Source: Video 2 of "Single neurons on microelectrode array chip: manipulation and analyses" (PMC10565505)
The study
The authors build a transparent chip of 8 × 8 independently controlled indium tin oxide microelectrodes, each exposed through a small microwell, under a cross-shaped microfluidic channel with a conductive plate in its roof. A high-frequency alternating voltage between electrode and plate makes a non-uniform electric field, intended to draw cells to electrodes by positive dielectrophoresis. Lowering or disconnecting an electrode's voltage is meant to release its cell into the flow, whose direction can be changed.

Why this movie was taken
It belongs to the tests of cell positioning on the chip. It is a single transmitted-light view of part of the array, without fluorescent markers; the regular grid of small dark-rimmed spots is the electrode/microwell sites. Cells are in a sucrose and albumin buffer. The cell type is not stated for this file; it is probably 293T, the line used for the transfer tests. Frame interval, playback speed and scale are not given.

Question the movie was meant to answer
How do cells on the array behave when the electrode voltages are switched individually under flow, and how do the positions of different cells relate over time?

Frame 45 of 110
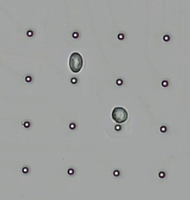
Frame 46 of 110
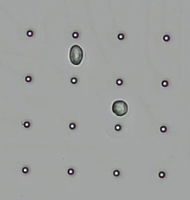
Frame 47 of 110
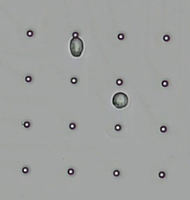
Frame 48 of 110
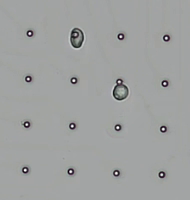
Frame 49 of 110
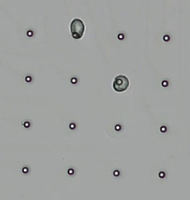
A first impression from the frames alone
Oval cell passes its well unslowed, then is pulled back upstream, resetting the spacing between the two cells. Seen: from frame 48 to 49 the oval cell crosses its well at full pace, so that the well ends up under its trailing end. By frames 52-53 it has moved back upstream by about a tenth of a row and stays there. As that retreat began, the round cell was still advancing onto its own well. Along the flow, the distance between the cells had grown beyond one row during transit; it returns to nearly one row. Known: positive dielectrophoresis pulls a polarisable cell back toward the field maximum from either side, whereas drag from one shared flow cannot move two neighbours in opposite directions. Inference: the electrode was probably switched on only after the cell had begun to leave, so the trap corrected an overshoot. The array may therefore remove position errors that build up during free drift. A brief local flow disturbance is less likely.

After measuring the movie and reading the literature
Trap pulls back a cell that overshot
In one event, a cell drifting in a flow slid past its trapping electrode and then moved about a tenth of an electrode spacing back upstream just as its neighbour was also stopped, probably because both electrical traps were switched on slightly late, although the voltages were not recorded.

What cannot be tested comes first: voltages are not given, and no moving debris is visible during the event. The cause is therefore inferred from one event.

The first reader was right that the oval cell overshoots its last visible well and moves back. It reaches 6.7 px (0.15 row) beyond the well at frame 49 and returns 4.6 px (0.10 row) over about four frames. An outline fit that ignores the well agrees, and a control pasting a cell image across the well shows no bias of that size. The stage does not move. This happens in 1 of the 6 captures in the movie.

Sideways motion is the best clue. Both cells drift slightly right with the flow. The oval crosses its well without being drawn in. Between frames 49 and 50 it jumps 1.8 px back to its column, and the round cell jumps 1.0 px toward its own, while its forward step falls from 8.5 to 3.1 px. Both cells of the pair were thus caught in one interval, one already past and one just arriving. A change in shared flow does not easily do this. In two other captures a cell lunges about 12 px onto its well from upstream without a pull-back, fitting a field already on. In Video1, sideways pull starts upstream of the well in 3 of 3 vertical captures.

Some measurements count against a simple story. The oval was moved alone at frames 14-20, so electrodes are not always switched together. In the capture at 34-37 the oval moved sideways past its column. After frame 50 the round cell drifted 0.8 px off its column and settled 0.3-0.4 px upstream, which a slight slackening of flow could cause. The oval's last step was its fastest, which a field already on could cause. I give late switching about 75%.

The wider claim, that the array removes spacing errors accumulated in drift, fails. Spacing is flat at 1.16-1.17 rows in frames 45-48 and changes at release and in the last step. Of two captures of both cells, one brought spacing closer to the wells' 1.034 and one left it farther away (1.08 against 1.03 before). Video1 gives no repeat, because its held cell shifts back when the flow reverses.

The paper describes stepwise concurrent transfer, citing this movie, and its simulation draws paths hooking back to an electrode. PMC9863554 reports a particle carried past by flow that returns to a dielectrophoretic trap. The event is real and ordinary trap physics, with nothing learned about cell biology.

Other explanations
1) Flow slackened while both cells were already held (about 12%). For: flow change shifts a held cell back in Video1; the round also settled 0.3-0.4 px upstream during 51-58; flow in 44-60 is not seen. Against: the oval moved upstream while the round still moved downstream at 49-50, with both jumping sideways to their wells; the round's return is about a tenth of the oval's; in the earlier hold one debris particle kept moving at about 18 px/frame. 2) Field on throughout, oval arriving high, overshooting and dropping back as in Figure 1B's simulated hooks (about 12%). For: its last step was its fastest (10.2 px against 8.3), which a field already on could cause; cell height is not measurable here. Against: no sideways pull before passing; round stopped in the same interval. 3) Artefact of mask, well optics, stage or repeated frames: under 1%, checks. 4) Inertial overshoot: not credible at this scale (established knowledge).

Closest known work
Nearest: PMC9863554 (opened by keyword): a particle in an AC dielectrophoretic trap is carried on along the flow at second 9, returns to the trapping chamber at second 10 and is held at the centre. Same event; differs in being a microparticle with quadrupole 3D electrodes and no second particle. PMC10565505 (source, opened): Figure 1B has the same hook-back in simulation. PMC4778053 (opened by keyword): trap array with self-aligned cells released into background flow; no overshoot passage found. PMC4641639, PMC12654393, PMC7143322 (opened by keyword): trapping, holding against flow and retrieval; no pull-back found. Left as new: only that a live cell does it on a microwell array while a neighbour is caught in the same frame interval.

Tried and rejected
Cell brightness and shape as a sign of height or field onset: confounded by the well's optics. Debris as tracer in frames 40-64: none moving found, though searches of this kind found the particle at frames 27-37 and Video1 debris. Well optics faking the sideways jump: rejected by outline fit and paste control. Video1 as a repeat: its backward shift follows flow reversal. 'Spacing error builds up in drift': rejected, flat in 45-48. 'All electrodes always switched together': rejected, the oval moved alone at 14-20.

